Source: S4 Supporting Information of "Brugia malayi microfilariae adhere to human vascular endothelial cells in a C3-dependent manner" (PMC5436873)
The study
The authors model in vitro how microfilariae (Mf, the first-stage, blood-dwelling larvae) of the filarial nematode Brugia malayi interact with human vascular endothelial cells, in static culture and under shear flow.

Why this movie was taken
It is one of the flow experiments. Human umbilical vein endothelial cells (HUVEC) were grown as a confluent monolayer in a fibronectin-coated microfluidic channel (VenaFlux system). Mf (10,000 per ml, according to the methods) were passed over them in medium with 10% human serum at 1.0 dyne/cm2, the higher of the flow settings. The view is a single greyscale panel of unlabelled cells and worms; no fluorescent marker is mentioned. The monolayer is the background and the Mf are the elongated worms. The identity of the rounded cells and clumps is not stated. Flow direction, frame interval, magnification and scale are not given. The file has 41 frames.

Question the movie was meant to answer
How do individual Mf behave at the endothelial monolayer under this flow, and does any part of the worm interact with the cells?

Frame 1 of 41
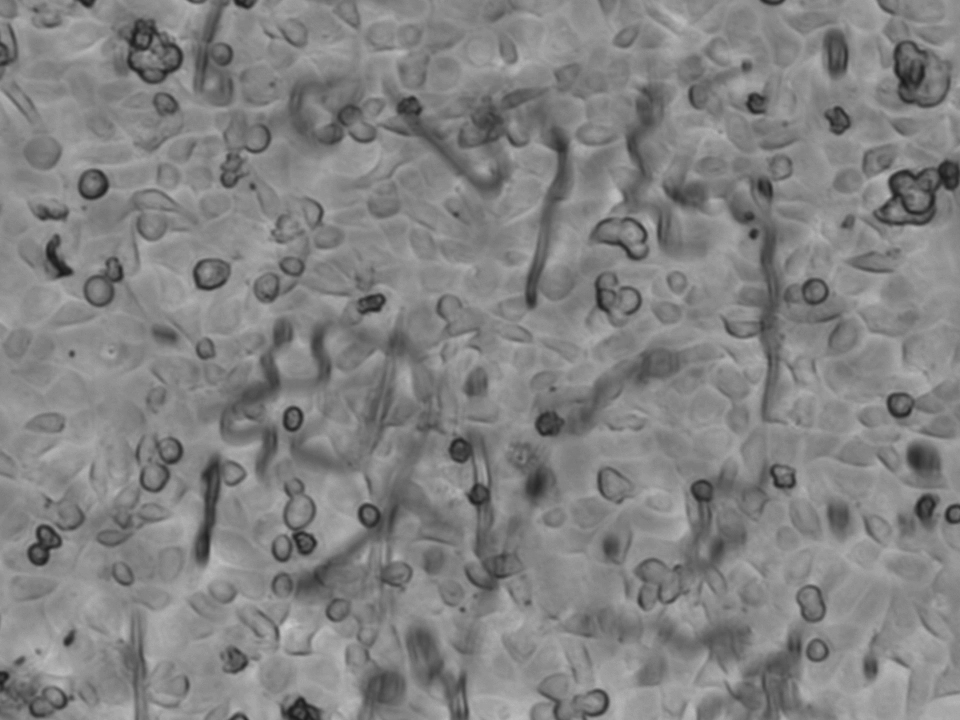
A confluent sheet of human endothelial cells lines this channel as a model vessel wall, and *Brugia malayi* microfilariae are carried over it in serum-containing medium. Each larva is far longer than an endothelial cell and propels itself by bending, with longitudinal body-wall muscles working against a pressurised body. In infected people, microfilariae of periodic strains leave the peripheral blood for part of each day and accumulate in deep vessels, notably in the lung, so they probably need some way to resist being swept away. The experiment asks whether larvae can hold on to endothelium against drag at 1.0 dyne/cm2, and whether a particular part of the body makes the contact.

The endothelium forms a largely continuous cobblestone, without strong elongation along one axis. Many larvae already lie over it: several are extended and roughly parallel, as drag would produce on a worm held at one end, while others are bent or sinuous, consistent with active muscle. Some are sharp along part of their length and blurred elsewhere, so parts of the body probably lie above the monolayer or are moving. Rounded cells and clumps, possibly detaching endothelium, sit among them. One frame cannot separate attachment from passage; a point that stays fixed while the rest of the worm moves would.

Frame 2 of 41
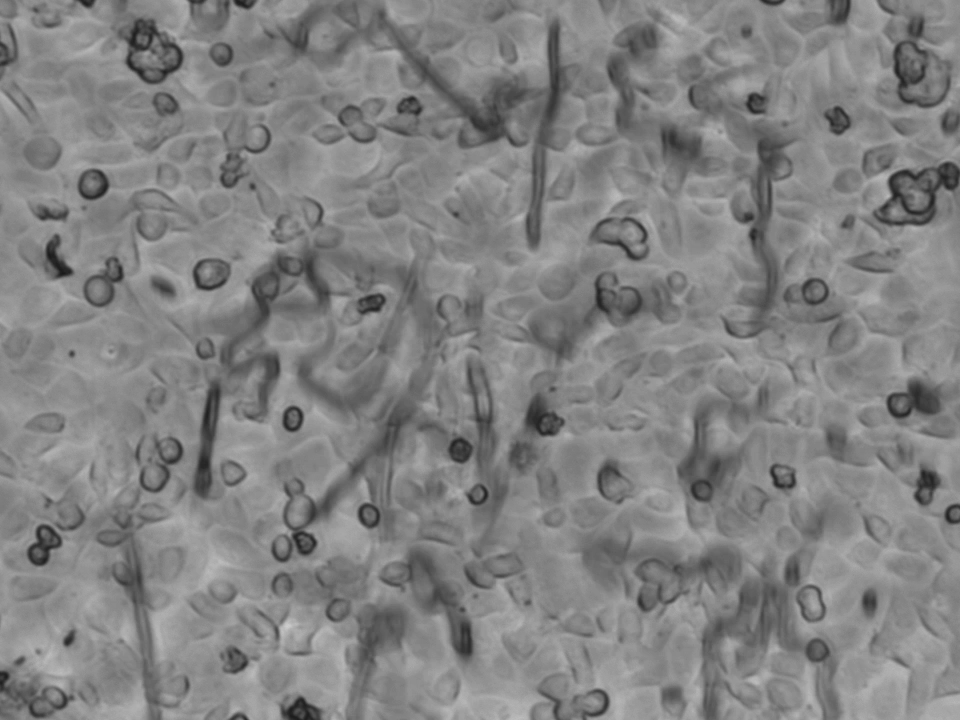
Flow is carrying most of the larvae over the endothelium, with no clear sign yet that any is held. The extended worms, the sinuous worms and several blurred, probably suspended, cells all shift the same way by broadly similar distances, while the monolayer and most sharply focused rounded cells stay put. That shared shift points to transport by the fluid and gives the local flow direction.

This weakens my earlier suggestion that parallel, extended larvae were held at one end: these worms travel along their length, and shear can align a long body without any anchor. Some larvae also change their bends as they travel; in the sinuous group, one trailing part becomes hooked. Muscle activity probably contributes, although uneven drag along a flexible body could too. Sharp focus shows only that a worm lies near the cell layer, not that it adheres. Capture would need a larva to lag behind its neighbours or keep one point fixed.

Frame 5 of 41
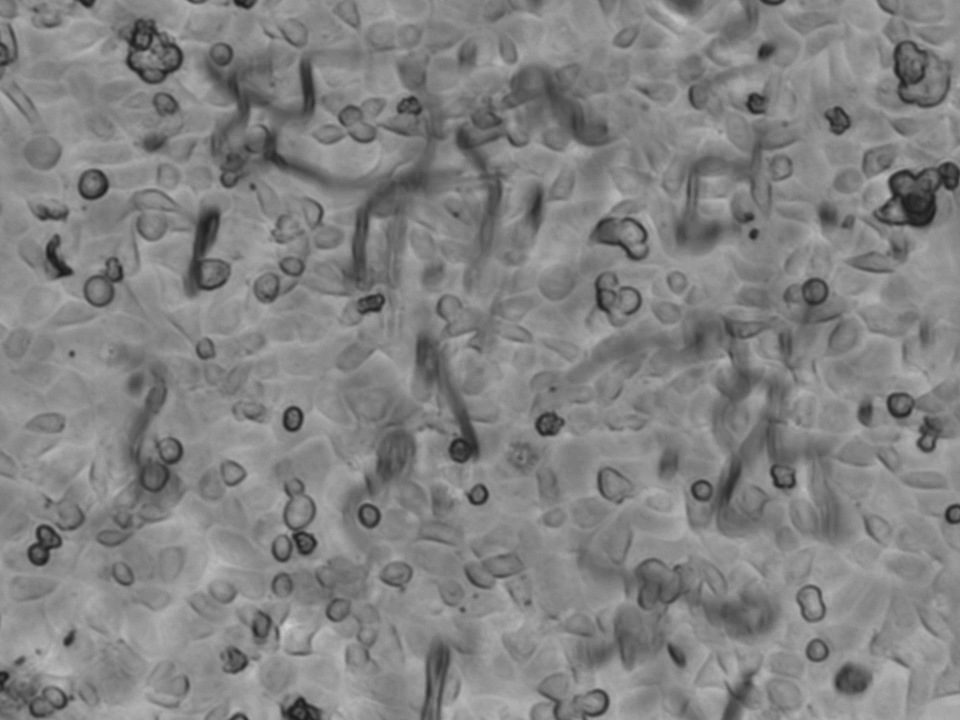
The fluid is still sweeping the microfilariae along, and the larvae I can follow show no grip on the endothelium. A suspended cell offers a useful comparison: the short straight larva and the hooked one keep pace with it from frame to frame, with no halt or progressive slowing. Adhesive contacts at this shear would be expected to slow a larva or pin part of it, so any contact here is probably too brief or too weak to resist drag.

The larvae are also reshaping in transit. In the central group, two fairly straight larvae develop sharp elbows, while the hooked larva nearby stays folded. Such different changes between neighbours in similar flow strengthen the case for body-wall muscle, though tumbling and tilting can alter the apparent shape; the short larva's shrinking outline probably reflects tilting. The monolayer and its resting rounded cells stay in place, so this flow does not visibly strip them.

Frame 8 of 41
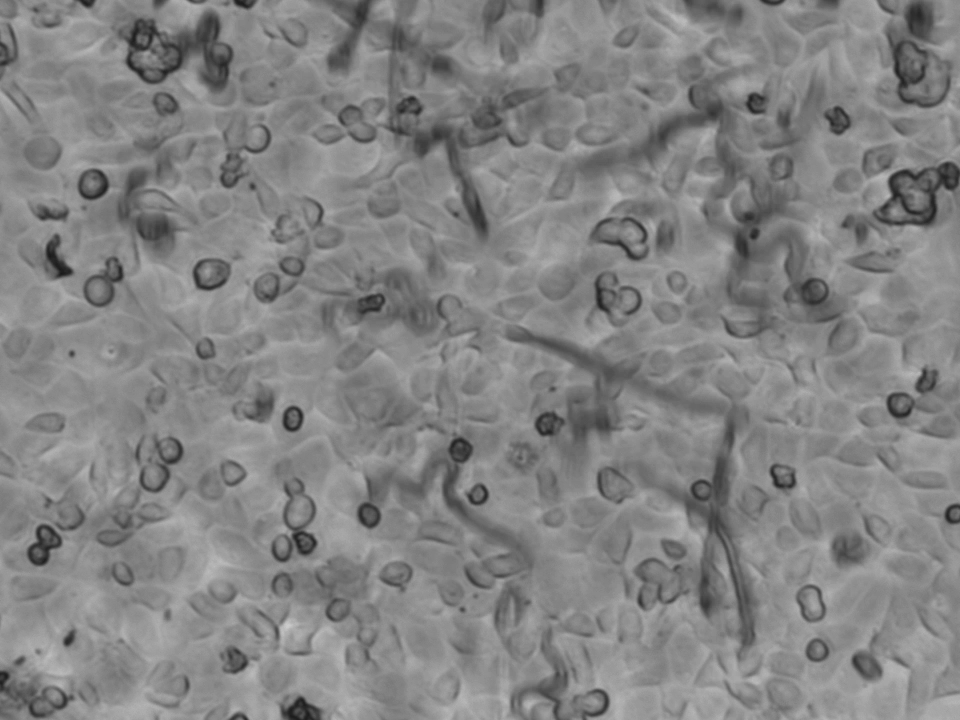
The flow still carries the larvae past the endothelium without a detectable hold. One well-resolved larva advances by nearly equal steps, at the same pace as a suspended cell, while its straight rear section trails. Its leading end folds back and then swings out sideways; such a local bend at steady speed fits body-wall muscle better than a snag, though tilting could contribute, and I cannot tell whether that end is the head.

Another larva appears progressively longer, probably by straightening or coming level, until it lies largely across the stream. It keeps advancing, whereas one tethered at an end should swing round to trail downstream. Its end overlaps a neighbour, but entanglement is uncertain.

My earlier use of lagging as a sign of capture needs correcting: two suspended cells also advance more slowly than others, and one of them comes into sharp focus. They are probably nearer the wall, where fluid moves more slowly. Arrest, or a fixed point on the worm, remains the stronger evidence.

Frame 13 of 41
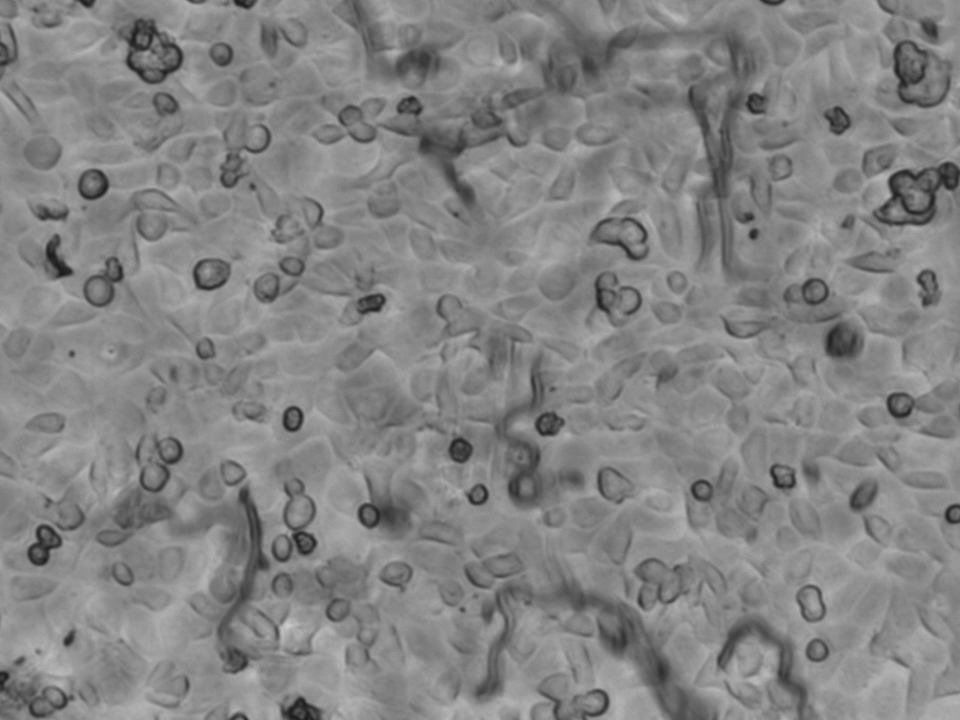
The flow still dominates: the microfilariae I can follow at mid-channel advance in broadly regular steps, outpacing the two slower suspended cells, so near-wall drag or adhesion is not visibly slowing them. The bent larva now over the upstream-to-downstream midline resembles one there before, but it is a new arrival; the earlier animal was swept out.

The cluster containing the cross-stream larva travels as a unit. Its two trailing bodies close from a splayed crossing into a near-parallel pair, probably aligned by shear, while the cross-stream body bends. This strengthens the possibility of worm-to-worm entanglement, though similar transport could also keep them together. The sinuous larva behind them tightens its waves, consistent with muscle activity.

One recently arrived larva is the first to look caught. Its upstream end, lying over a flat part of the monolayer, fails to advance over the latest step, while its downstream half is carried on by about a fifth of a body length and the fold between them opens; freely drifting neighbours cover about a quarter. An adhesive contact at the upstream end would produce this. Active unbending could also push that end back against the stream, and one step is brief. The stationary clump lies under the fold, not under the end, so it is a less likely anchor.

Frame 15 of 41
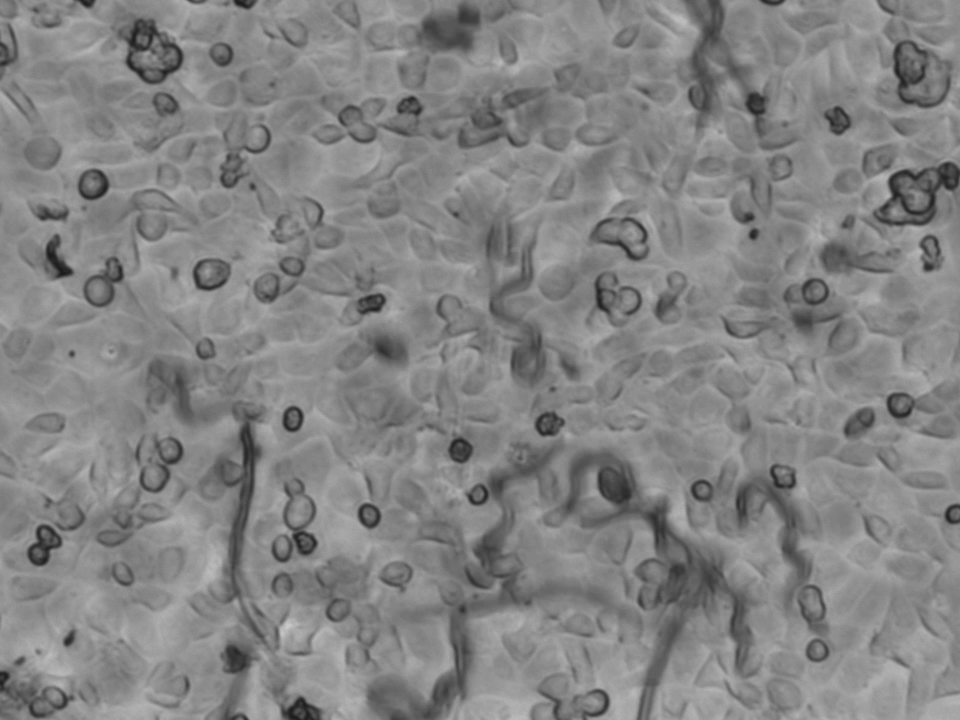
One microfilaria now shows the clearest hold so far, and its body is being drawn out along the stream. Its upstream end remains beside the same flat cell of the monolayer, while the fold opens and the body extends downstream. Its downstream tip had been moving at about two-thirds of the flow's pace; over the latest step it slows to less than a tenth of a body length, where neighbours still cover about a quarter. The tip stops close to the edge of a small flat cell, so either the body has nearly come taut on an upstream anchor or the tip has touched down as well. A blurred larva crossing its front travels on with the fluid, so it is a different worm. The clump that lay under the fold is now off to the side, which makes it an unlikely anchor.

The departing pair spreads back into an X before leaving, so my suggestion that shear was aligning it looks wrong; the bodies stay crossed, favouring entanglement. Upstream, several larvae converge in another travelling tangle, and a suspended cell keeps pace with it, perhaps stuck to the worms or simply sharing their flow. Worm-to-worm association therefore lasts in transit, but only the contact near the endothelium is stopping a worm.

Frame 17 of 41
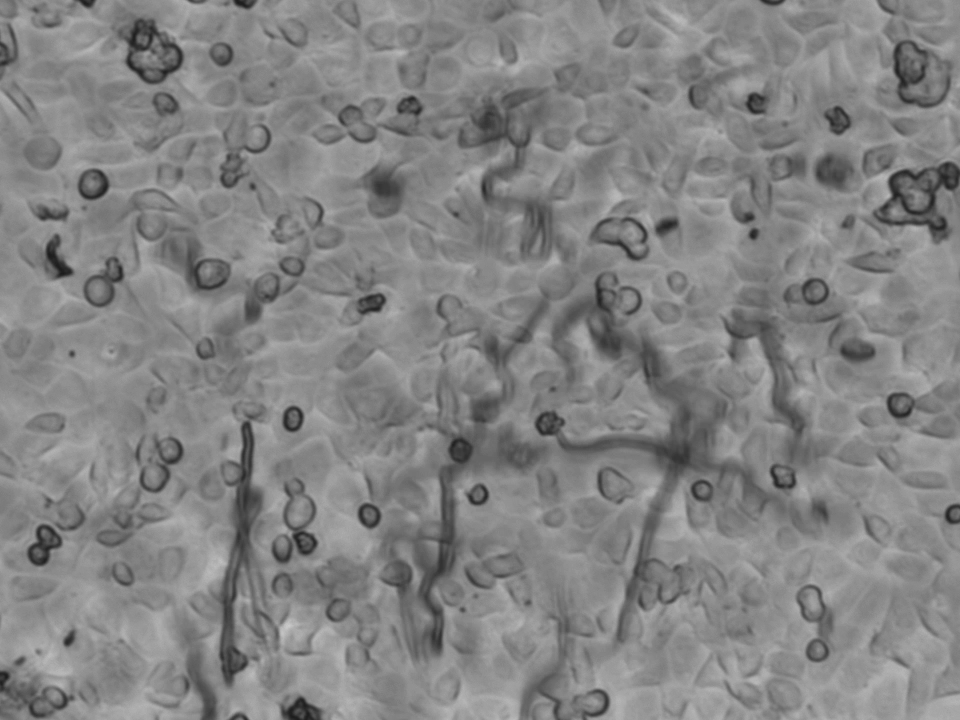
One microfilaria is now arrested over the endothelium along its whole length. Its downstream tip has not moved since it reached the edge of the small flat cell, and its pale upstream end stays beside the larger flat cell, while sinuous neighbours and the travelling tangle move on by about a quarter of a worm length per step. Its body lies straight along the stream, as it would if the upstream end were held and drag kept the rest taut. A taut worm has a still tip anyway, so I cannot yet tell whether that tip is also attached. A newly arrived larva slides in over its rear half, which partly hides the upstream end. Whether endothelium or the coated floor supplies the hold cannot be read here.

The blurred larva that crossed its front has gone on with the fluid, leaving a gap.

Elsewhere, the tangle travels with its suspended cell while its members rebend. A curved tip in it now meets a resting rounded cell, but this may be chance overlap in passing.

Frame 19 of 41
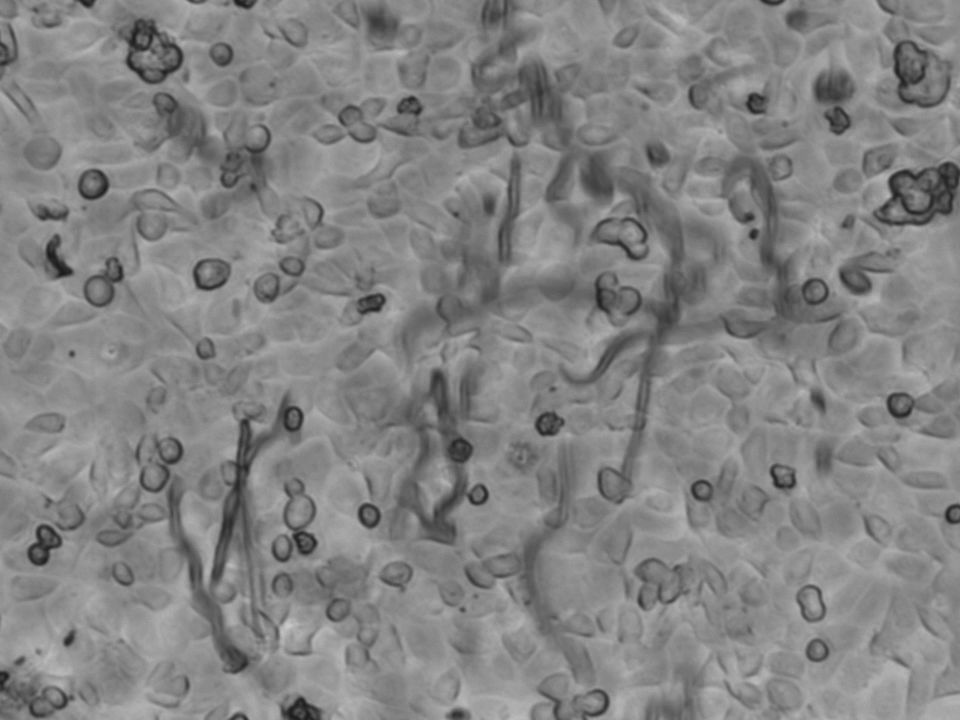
The held microfilaria stays put while another larva slides along it. Its downstream tip remains at the edge of the small flat cell, and its pale upstream stretch still reaches the larger flat cell, swinging a little sideways. The darker body that moves off the clump and along the held worm belongs to the passing larva: its rear advances step after step, and its front loops out and branches away past the fixed tip. Contact with a moving worm does not dislodge the held one, so the grip withstands some extra tugging as well as drag. The stationary ends and straight body fit an upstream hold with drag keeping the rest extended, perhaps with the tip attached too. Simple slow flow near the wall would not stop both ends. I cannot tell which end is the head, or what molecules might bind it.

The clump is now crossed by another travelling larva and plays no visible part in the hold. In the tangle, the curved tip lags beside the resting cell, then clears it while the cell stays put: any contact there was brief.

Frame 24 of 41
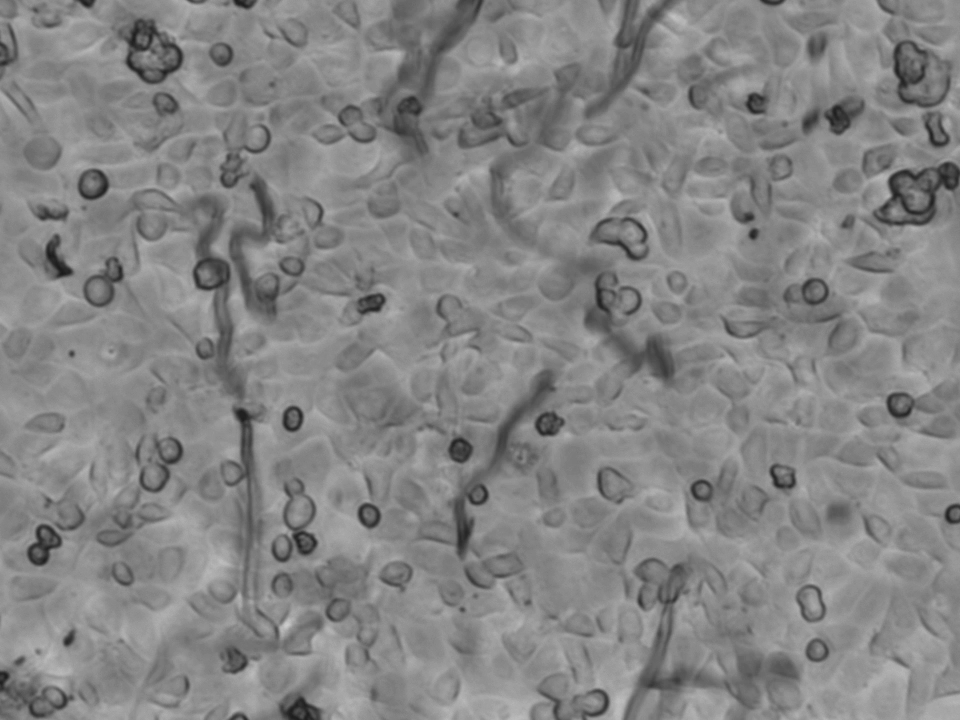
One microfilaria is still holding against the flow at both ends of its visible body. As neighbours clear it, a straight, sharply focused worm remains, running from the downstream tip at the small flat cell to a pale upstream end beside the larger flat cell. The upstream end creeps by less than a tenth of a body length and sways slightly sideways, and the tip hardly moves, while two sinuous larvae slide over the worm and travel on by about a full length. Slow near-wall flow alone is therefore an unlikely explanation.

A body held at or near its upstream end would be pulled straight by drag, so that end probably bears load. A worm held only by its downstream tip would be pushed from behind and should buckle or swing round, which has not happened. The tip could be attached as well, and contact along the length is possible. Serum proteins bridging worm and endothelium could contribute, but that is a guess.

The large tangle has mostly been swept away, leaving the resting cells beneath it in place.

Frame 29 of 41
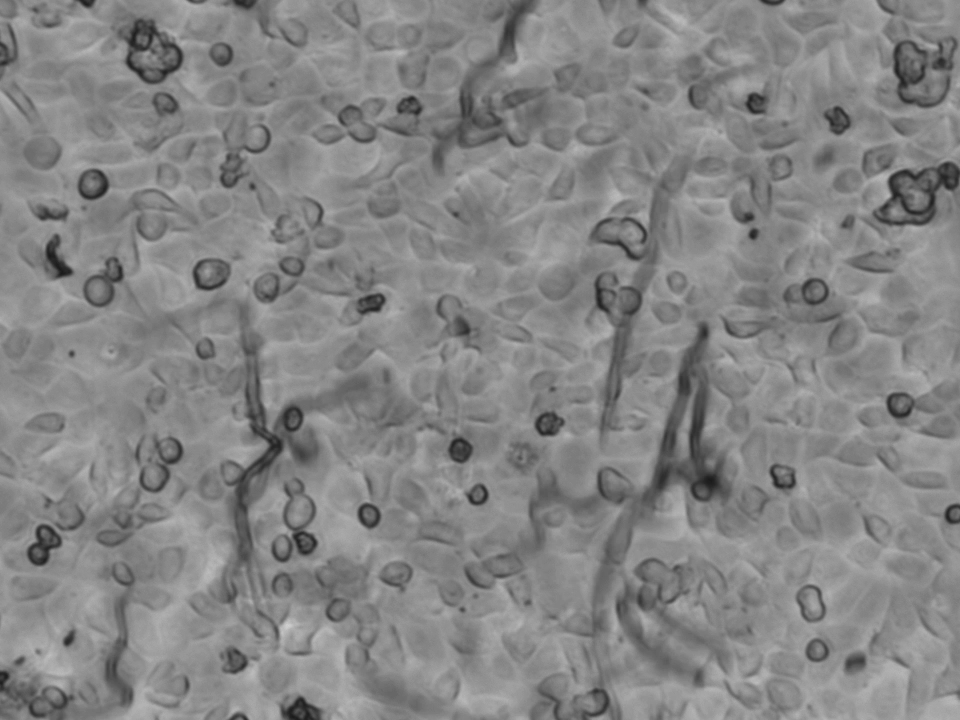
The held microfilaria is now being jostled by passing larvae, and its downstream tip shows signs of a grip of its own. The two sinuous larvae that had slid over it travel on and out, but a newly arrived larva runs along its body and blurred, folded ones drape across its downstream part. A fold there slows to about half the pace of a lone straight larva nearby, so it is probably snagged on the held worm, although slower fluid near the wall could contribute.

Under that load a sharp kink forms just upstream of the tip and bulges sideways. The tip first shifts slightly back against the flow, yet stays by the same small flat cell, and the pale upstream end reappears close to its former place. A free tip would be swept downstream once it was disturbed; a body that buckles between two nearly fixed ends fits attachment at both. The worm's own muscles may also be making the kink, and overlapping bodies leave its outline uncertain in places.

Elsewhere, the large tangle keeps rebending and moving downstream, falling behind the lone larva, without dislodging the resting cells beneath it.

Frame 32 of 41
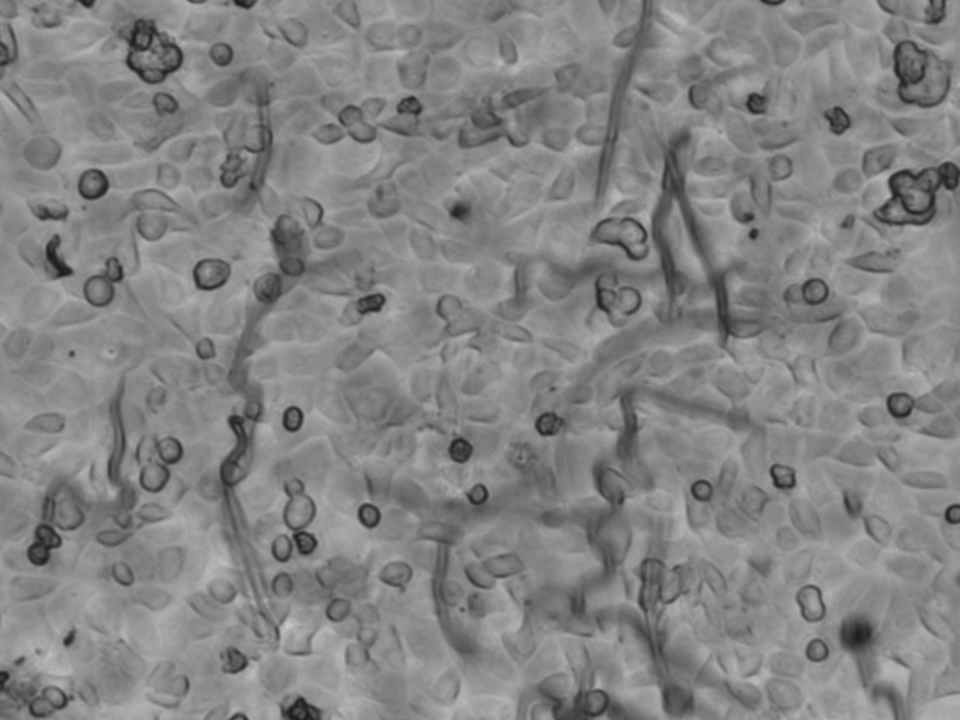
One microfilaria still resists the flow, and it now looks held near both ends. As passing larvae clear it, a nearly straight upstream stretch emerges whose end stays beside the flat cell, swaying sideways by less than a tenth of a body length. The downstream tip also keeps its place by the small flat cell, while the body between changes from a sharp kink to an arc and then a small S-shaped curl. Drag should pull a free downstream part straight, so a mobile middle between two stationary ends fits attachment at both better than an upstream hold alone, and better than contact along the whole body. Muscle probably drives the rebending, though drag and passing worms could contribute. The movie does not identify which end is the head or the surface gripping either one.

The folded larva draped over the held worm first lags, then approaches the lone larva's pace as its fold slides off, supporting a temporary snag.

In the large tangle, two bodies spread but remain joined at their leading point while travelling steadily, consistent with entanglement without arrest. The resting cells beneath remain in place.

